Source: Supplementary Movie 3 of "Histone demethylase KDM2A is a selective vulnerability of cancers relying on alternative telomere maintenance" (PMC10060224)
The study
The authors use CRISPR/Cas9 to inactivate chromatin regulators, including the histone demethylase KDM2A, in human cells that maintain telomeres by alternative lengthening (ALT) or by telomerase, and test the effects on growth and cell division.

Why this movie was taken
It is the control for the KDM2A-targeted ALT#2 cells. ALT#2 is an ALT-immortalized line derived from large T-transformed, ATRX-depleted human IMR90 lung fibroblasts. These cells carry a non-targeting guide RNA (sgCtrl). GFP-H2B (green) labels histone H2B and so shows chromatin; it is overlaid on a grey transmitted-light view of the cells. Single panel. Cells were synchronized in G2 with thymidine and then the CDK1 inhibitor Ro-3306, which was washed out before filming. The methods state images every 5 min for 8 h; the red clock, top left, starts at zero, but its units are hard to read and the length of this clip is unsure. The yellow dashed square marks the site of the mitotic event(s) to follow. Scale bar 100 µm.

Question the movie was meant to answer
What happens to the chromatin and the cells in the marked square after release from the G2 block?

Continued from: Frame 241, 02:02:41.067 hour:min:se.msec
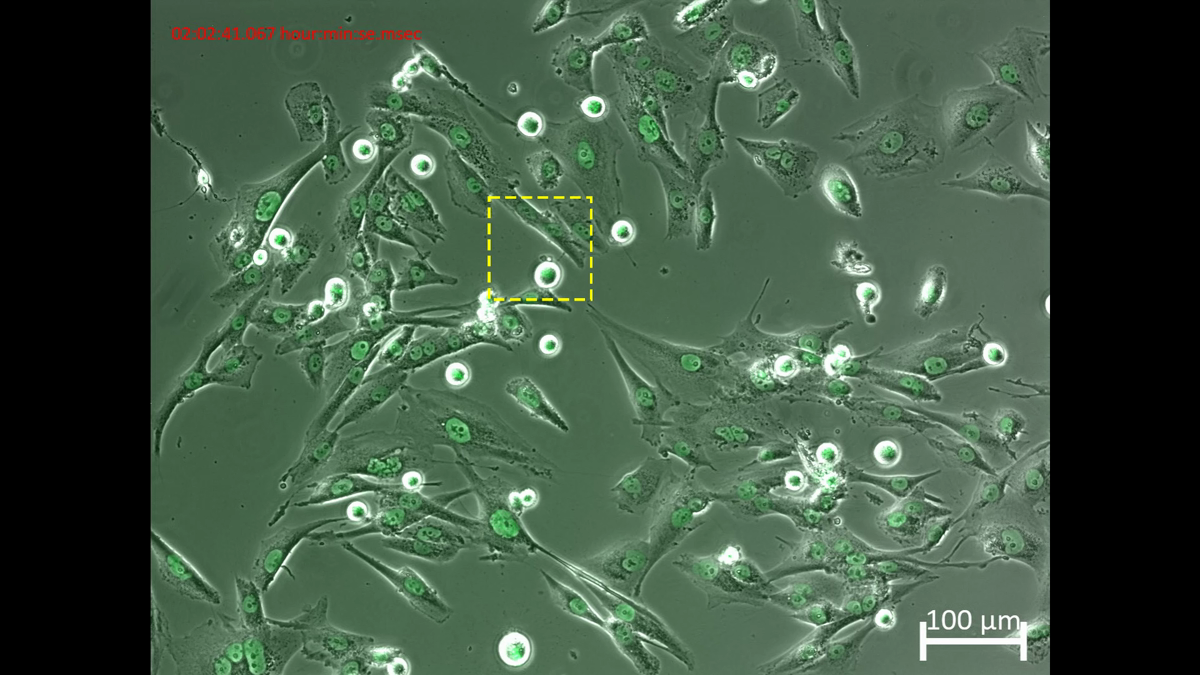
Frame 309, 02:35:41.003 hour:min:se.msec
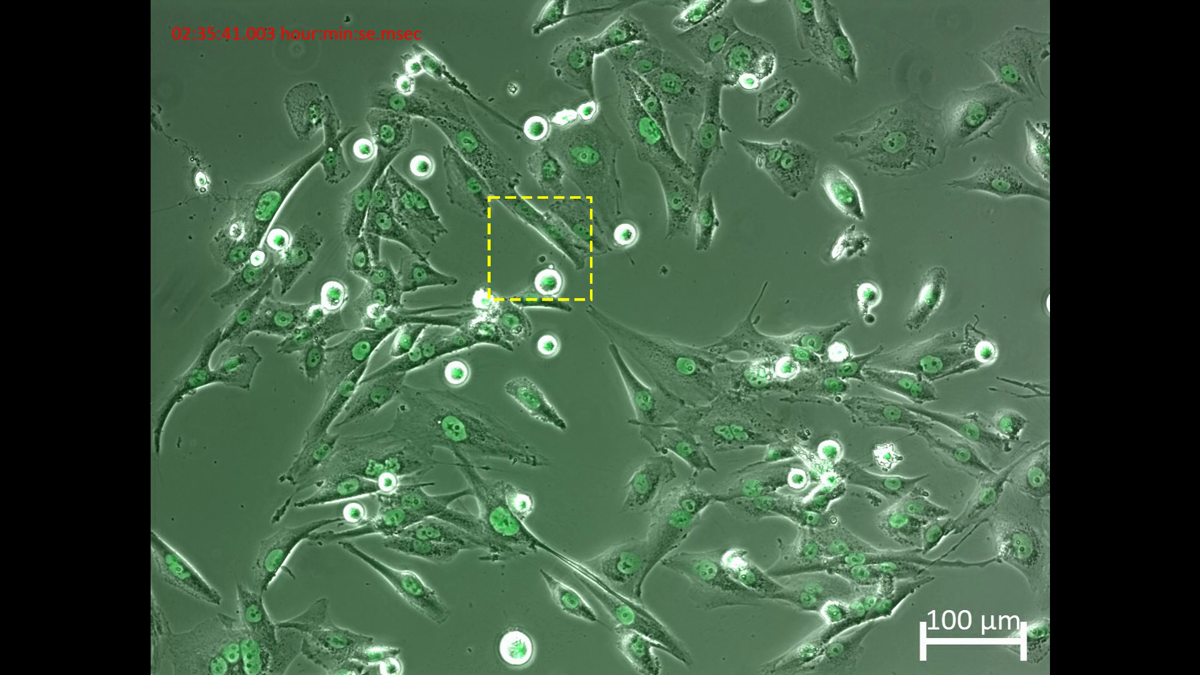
The marked cell is still held before anaphase, now more than 90 clock minutes after rounding. Its cortex stays spherical around a single GFP-H2B mass, with no elongation or furrow. Sustained checkpoint signalling could keep cohesin intact this long, perhaps because some chromosomes attach slowly.

A round cell above and to the right of the square, by contrast, probably divided. It elongated by about 2:18, became two-lobed some six minutes later, blebbed, and by 2:35 had drawn out into two refractile bodies. That sequence fits anaphase elongation, furrowing and transient cortical instability, although glare hides chromatin in the blebbed body. The sphere directly above the square remains undivided.

The first right-hand pair did not stay apart. Its two lobes drew together between about 2:18 and 2:27 into a single round body, as a regressing furrow would produce. Nearby, a sphere contracted and then broke into a ragged, shrunken body without a visible furrow, so it probably died. The ragged cell lower in that group has stayed irregular for half an hour, making death likelier than transient cytokinetic blebbing. The lower-centre pair now looks like one compact body; overlap, respreading of one daughter or furrow regression could each explain this.

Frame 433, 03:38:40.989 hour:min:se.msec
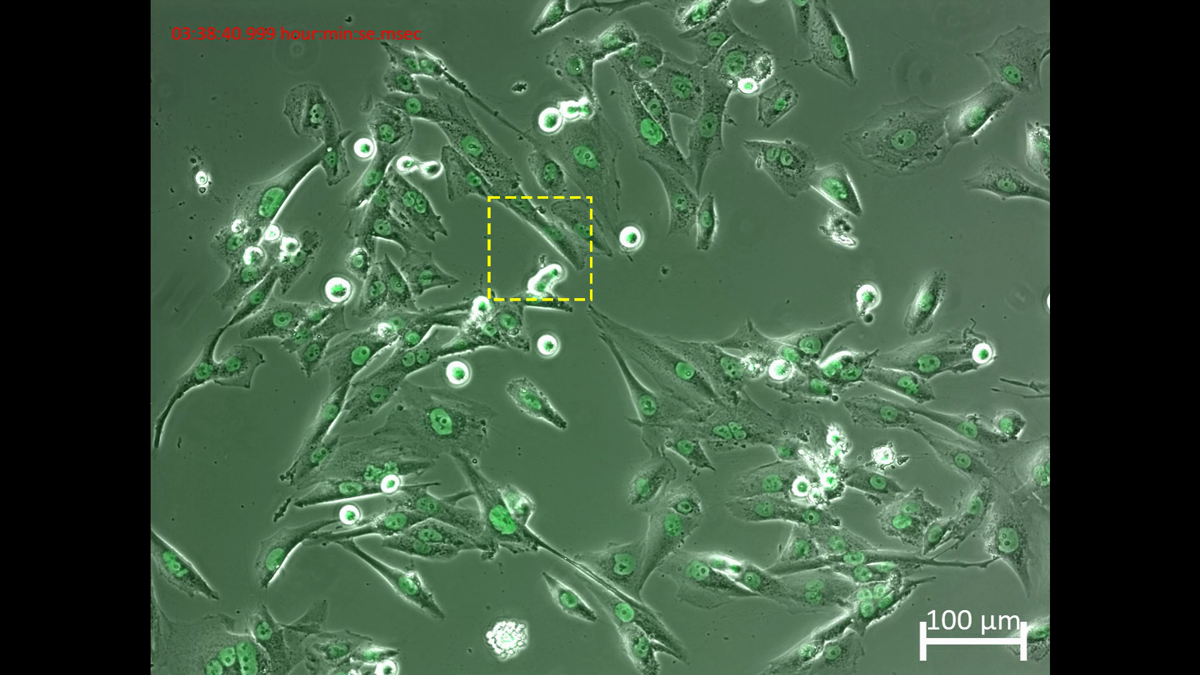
The marked cell has entered anaphase, some two and a half clock hours after it rounded, so its spindle checkpoint has probably been satisfied. It was still spherical around one chromatin mass at 3:32; three minutes later it had elongated and its GFP-H2B formed two masses, which now lie about 15 µm apart in a bent, bulging body. Separase cleavage of cohesin and spindle elongation would produce so abrupt a switch after a long hold. Weaker GFP-H2B signal remains between the masses, so lagging or bridging chromatin is possible, although out-of-focus light could add to it. A furrow is not yet clear.

A sphere in the upper-left group became two joined bodies over the same last six minutes. The earlier upper-left daughters have flattened, and a blebbing cell at lower right resolved into two bodies that then spread, consistent with falling CDK1 activity and rebuilt adhesions. The daughters above and to the right of the square have instead pressed closer together, with a strand of GFP-H2B apparently joining their two masses since about 3:30. The first right-hand pair, already merged into one sphere, has begun to flatten as one body. By contrast, the large sphere at the bottom burst into knobs around 3:17 and stayed that way, with little visible GFP-H2B, so it probably died in mitosis.

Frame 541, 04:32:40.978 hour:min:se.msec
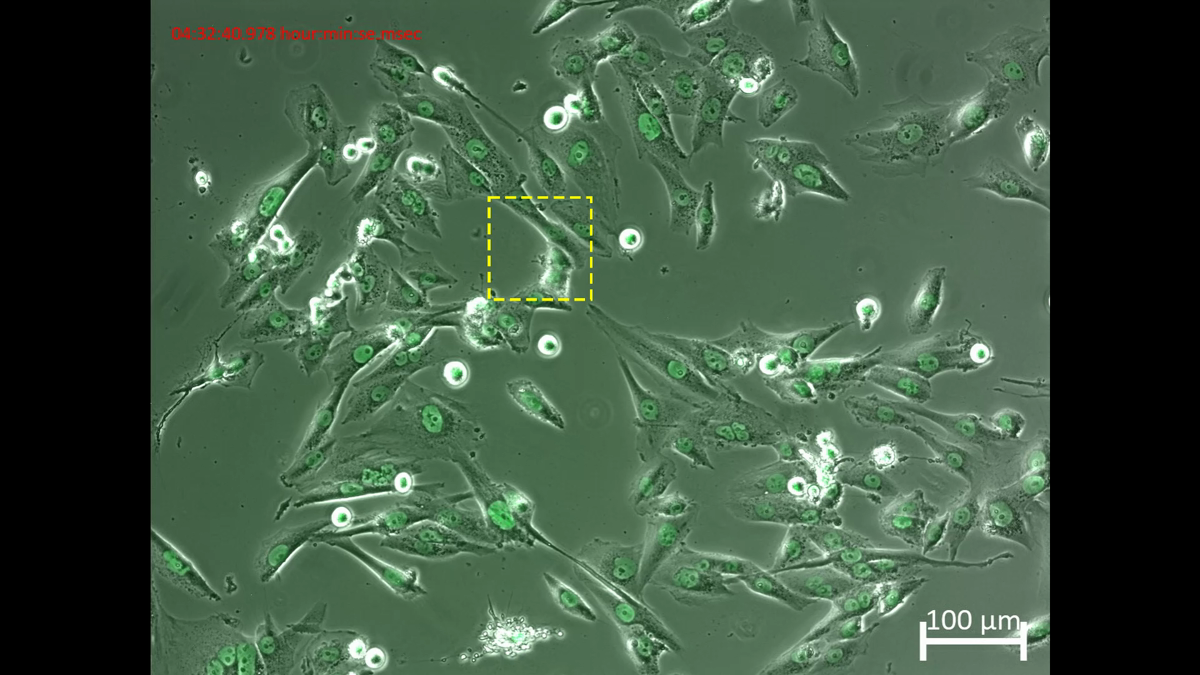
The marked cell separates its chromatin and then leaves mitosis. By about 3:50 its blebbing body has resolved into two lobes, each holding its own GFP-H2B mass, so anaphase and furrowing took place after the long hold. The blebs calm by about 4:05 and the lobes flatten steadily from about 4:14: falling CDK1 activity would relax the cortex and let focal adhesions rebuild. GFP-H2B then turns diffuse and dimmer in two regions, suggesting that two nuclei are decondensing side by side. The lobes never move apart, so abscission is not shown.

Near the upper-left group, one sphere became two joined bodies by about 4:05, while the pair that formed there last interval drew together after about 4:23 into one rounded body holding two chromatin masses, probably through furrow regression. A larger sphere left of the square elongated after 4:05 and became a knobbly chain, either blebbing cytokinesis or death. The burst cell at the bottom spread into beaded fragments, strengthening the case for death. Several spheres near the square still retain one chromatin mass, so delayed mitosis is not unique to the marked cell.

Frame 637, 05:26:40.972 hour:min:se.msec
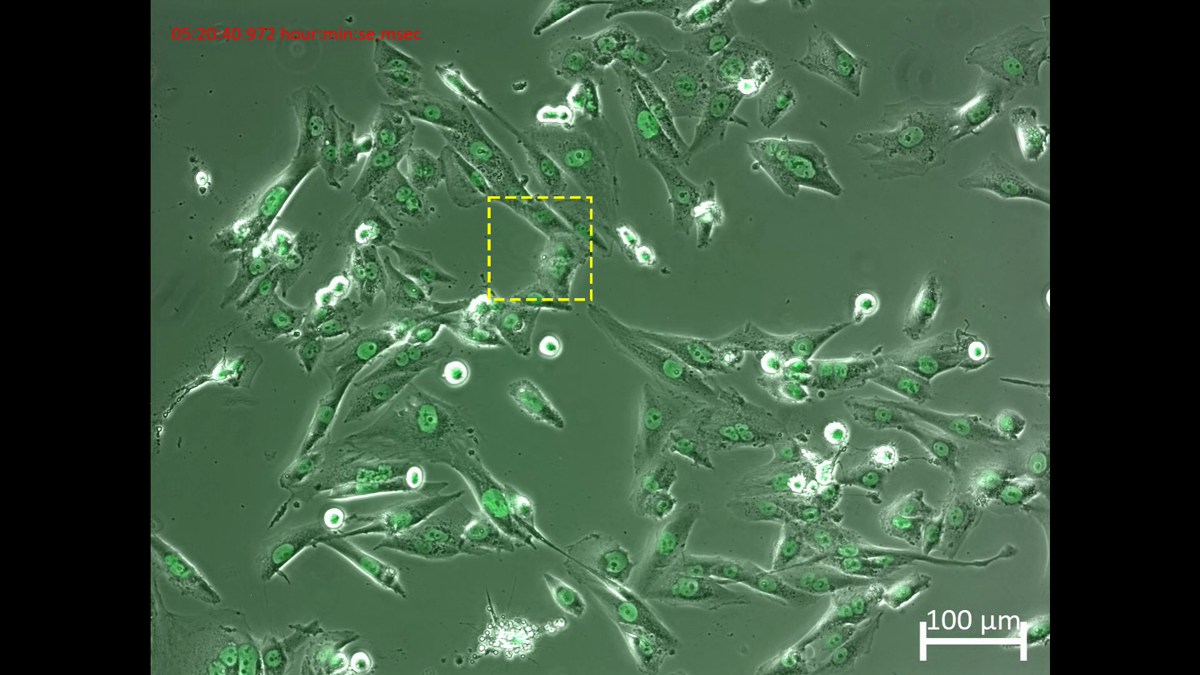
The two halves of the marked cell are settling back into interphase. Over roughly 50 clock minutes their remaining refractility fades and they flatten, as expected when CDK1 activity stays low and adhesions rebuild. From about 4:53 a thin bright seam runs between two GFP-H2B regions of nearly equal area and brightness, so chromatin was shared about evenly and a boundary, or at least a deep furrow, separated the halves. The seam begins to fade in the last image, which could be overlap of two daughters or the start of furrow regression.

The sphere just right of the square gives a cleaner division. It held one chromatin mass until after 5:00, elongated, and within about 9 minutes became two joined bodies, each with its own GFP-H2B mass. That fits prompt cohesin cleavage, chromatid separation and furrowing after a long hold. A sphere above the square became two-lobed over the same final step.

The knobbly chain left of the square has resolved into two smooth bodies, favouring blebbing cytokinesis over death. Two spheres just below the square remain undivided, so anaphase timing stays highly variable even in control cells.

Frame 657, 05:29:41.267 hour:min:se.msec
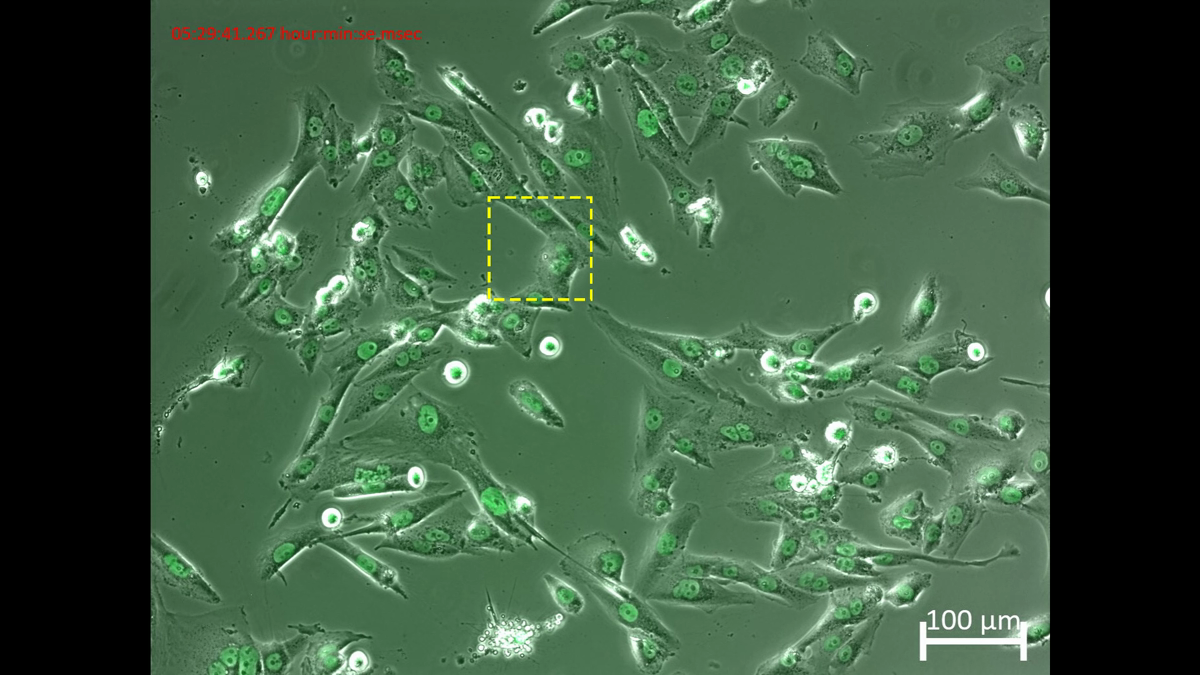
The marked cell loses the boundary between its two halves: the seam that lay between the GFP-H2B regions fades and is gone by 5:29, leaving two closely packed chromatin regions in what looks like one flat body. A furrow that regressed before abscission would do this and leave a binucleate cell, although one daughter sliding over the other is possible. Its body stays spread, so its adhesions appear stable.

Elsewhere cells are finishing furrowing. Above the square, the smooth two-lobed cell bulges irregularly and pivots into two rounded lobes meeting at a narrow junction. This supports furrow ingression with brief cortical instability, although glare hides how its chromatin was shared. The pair just right of the square keeps two GFP-H2B masses but packs more closely together. Daughters may still be tethered by a midbody before abscission; closer packing alone does not show furrow regression.

Both spheres below the square still hold one chromatin mass, extending their apparent mitotic delay. The previous image's own clock appears to read 5:20:40, making this interval about nine minutes.

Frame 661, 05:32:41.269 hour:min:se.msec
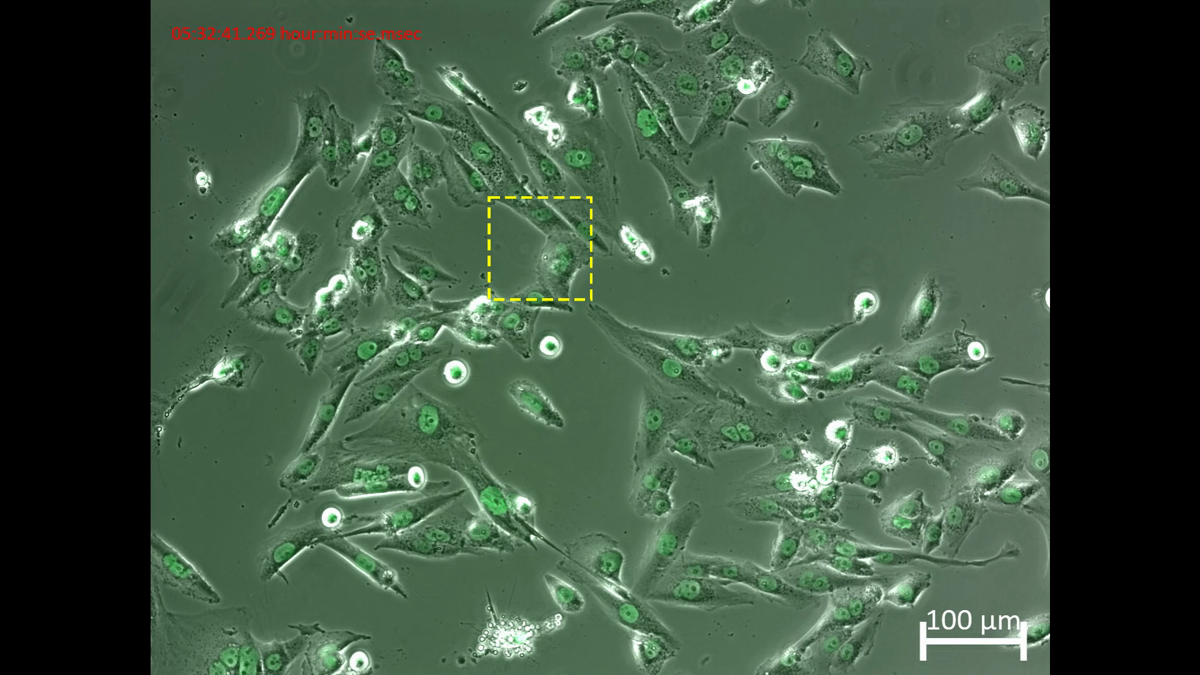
Little changes over these three clock minutes, and the marked cell holds its post-mitotic state: its body stays spread, with no renewed rounding, as expected if CDK1 activity remains low and adhesions persist. No boundary has reappeared between its two GFP-H2B regions, which keeps a binucleate cell the likelier reading over two overlapping daughters.

The two-lobed cell above the square is still remodelling its cortex. Its lobes, smooth a moment ago, have become knobbly again around their junction. Actomyosin pressure probably keeps pushing out and retracting blebs late in cytokinesis, before the cortex relaxes. Glare still hides how its chromatin was shared.

The pair right of the square remains two joined bodies, each with GFP-H2B, so neither respreading nor furrow regression is visible. Both spheres below the square keep a single chromatin mass, still apparently waiting for anaphase. GFP-H2B and background dim together, so this is not chromatin loss.

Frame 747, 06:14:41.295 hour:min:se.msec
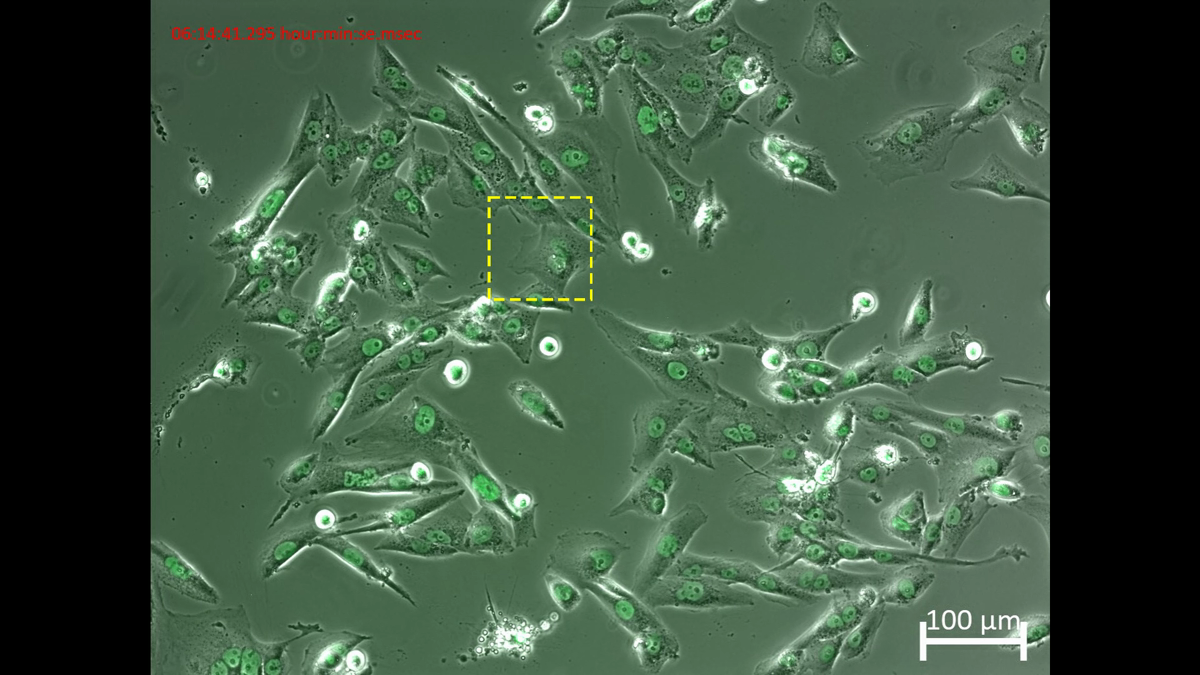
The marked cell continues to spread after its long mitosis: its cytoplasm extends into a broad, thin lamella toward the cell-free side of the square, probably through new adhesions and actin-driven protrusion. Its outline is single, while a rounder nucleus begins to show beside a patchier GFP-H2B region, so one cell with two nuclei looks likelier than two daughters.

Cytokinesis nearby is calming. The cell above the square blebs until about 6:00, then smooths into two adjoining rounded bodies, which favours transient cortical instability over death. Right of the square, the daughters tighten into two neat spheres with their GFP-H2B masses closer together; they show no regression yet. The pair left of the square, by contrast, loses its waist and flattens into one elongated outline. In the upper left, the first-divided daughters lose the boundary that had lain between them, leaving two nuclei in what looks like one body. Furrow regression explains both, though overlap is possible.

At upper right, two flat cells overlap, one with a large lobed nucleus and one with two small nuclei. The second abruptly contracts between 6:05 and 6:08 and becomes ragged and refractile. Late mitotic entry is possible, but its uneven contraction also fits detachment or early death. Both spheres below the square still show no chromatid separation.

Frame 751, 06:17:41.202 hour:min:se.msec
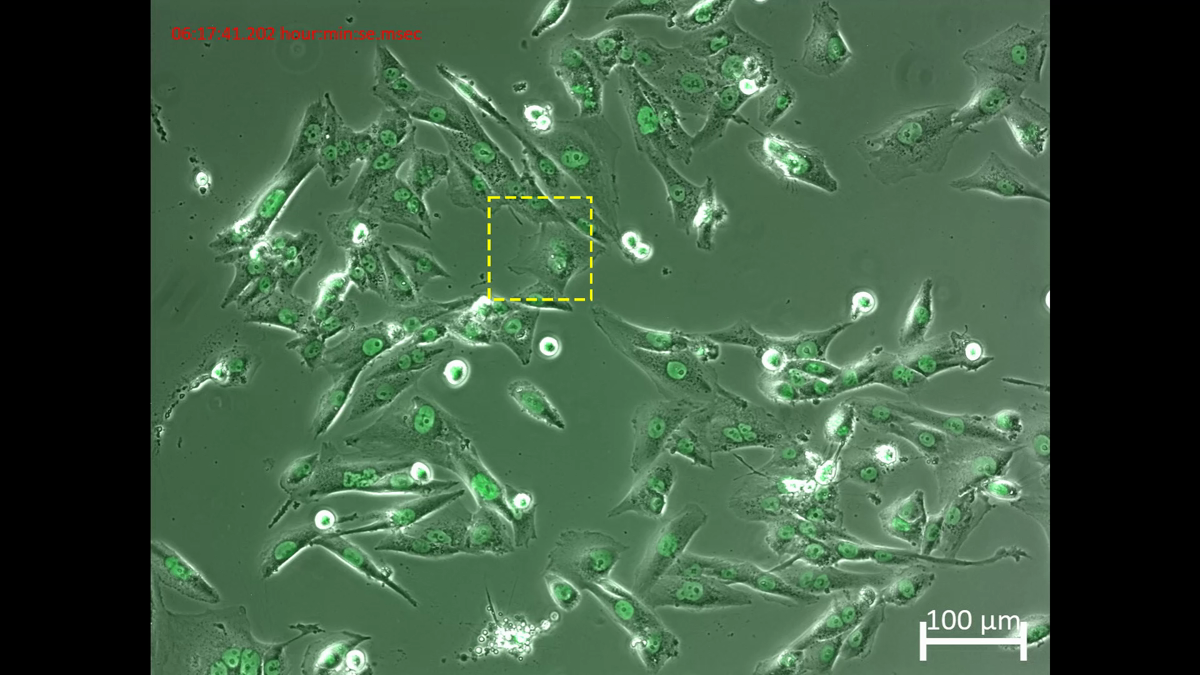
Little changes over these three clock minutes, and the marked cell keeps its post-mitotic, adherent state. Its broad lamella persists at the cell-free side, so its adhesions are probably stable. No boundary is visible between its two GFP-H2B regions, so a binucleate cell remains the likelier reading.

The daughters right of the square stay as two neat spheres, each with GFP-H2B, with no respreading yet. Both spheres below the square keep one compact chromatin mass and no furrow, so anaphase remains delayed. At upper right, the contracting cell stays refractile beside the flat neighbour with the lobed nucleus; its failure to round fully within minutes leaves detachment or early death as plausible as late mitotic entry.

In the lower-left group, a flat, adherent cell carries GFP-H2B divided into a cluster of small lobes. Nuclear envelopes re-forming around scattered chromosomes after a failed mitosis could produce this, and its spread body argues against apoptosis, but this interval does not show its origin.

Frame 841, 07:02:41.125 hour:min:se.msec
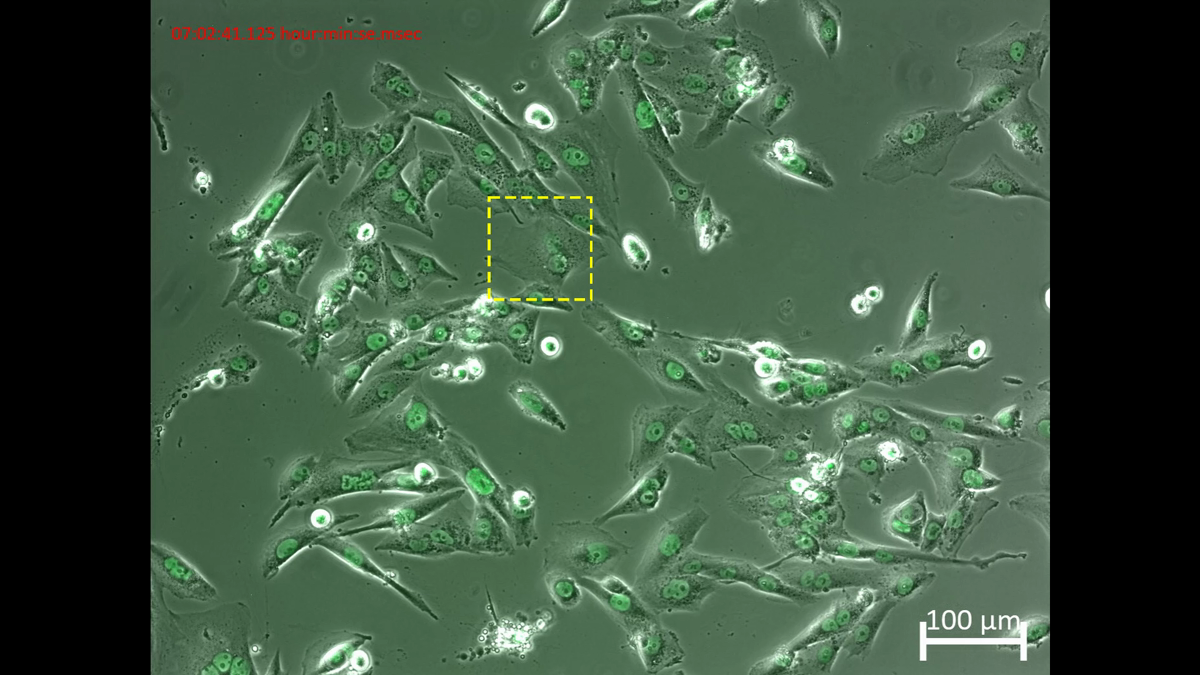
Two more long-held control cells have released into anaphase. One of the two spheres below the square elongated by about 6:26, formed two bodies three minutes later and then became a knobbly chain; the other still holds one chromatin mass. The isolated sphere on the right elongated by about 6:32, blebbed within minutes, then calmed into two joined round bodies, as expected when cytokinetic cortical pressure subsides.

Furrows nearby are being lost rather than completed. The pairs above and right of the square each shallow their waist step by step from about 6:26, look like a single dumbbell by 6:38 and become one oval body by 7:02. Such gradual rounding-out fits furrow regression before abscission better than one daughter sliding behind the other, and it would leave binucleate cells.

The marked cell's lamella spreads further, supporting its survival. Its GFP-H2B now forms a rounder nucleus around a nucleolus-like gap and a second region above it, within one outline.

At upper right, the contracted cell has rounded into a knobbly sphere beside its flat neighbour. A triangular, spread cell in the right-hand group abruptly collapsed along its long process after about 6:53, probably through adhesion loss; mitotic rounding is possible.

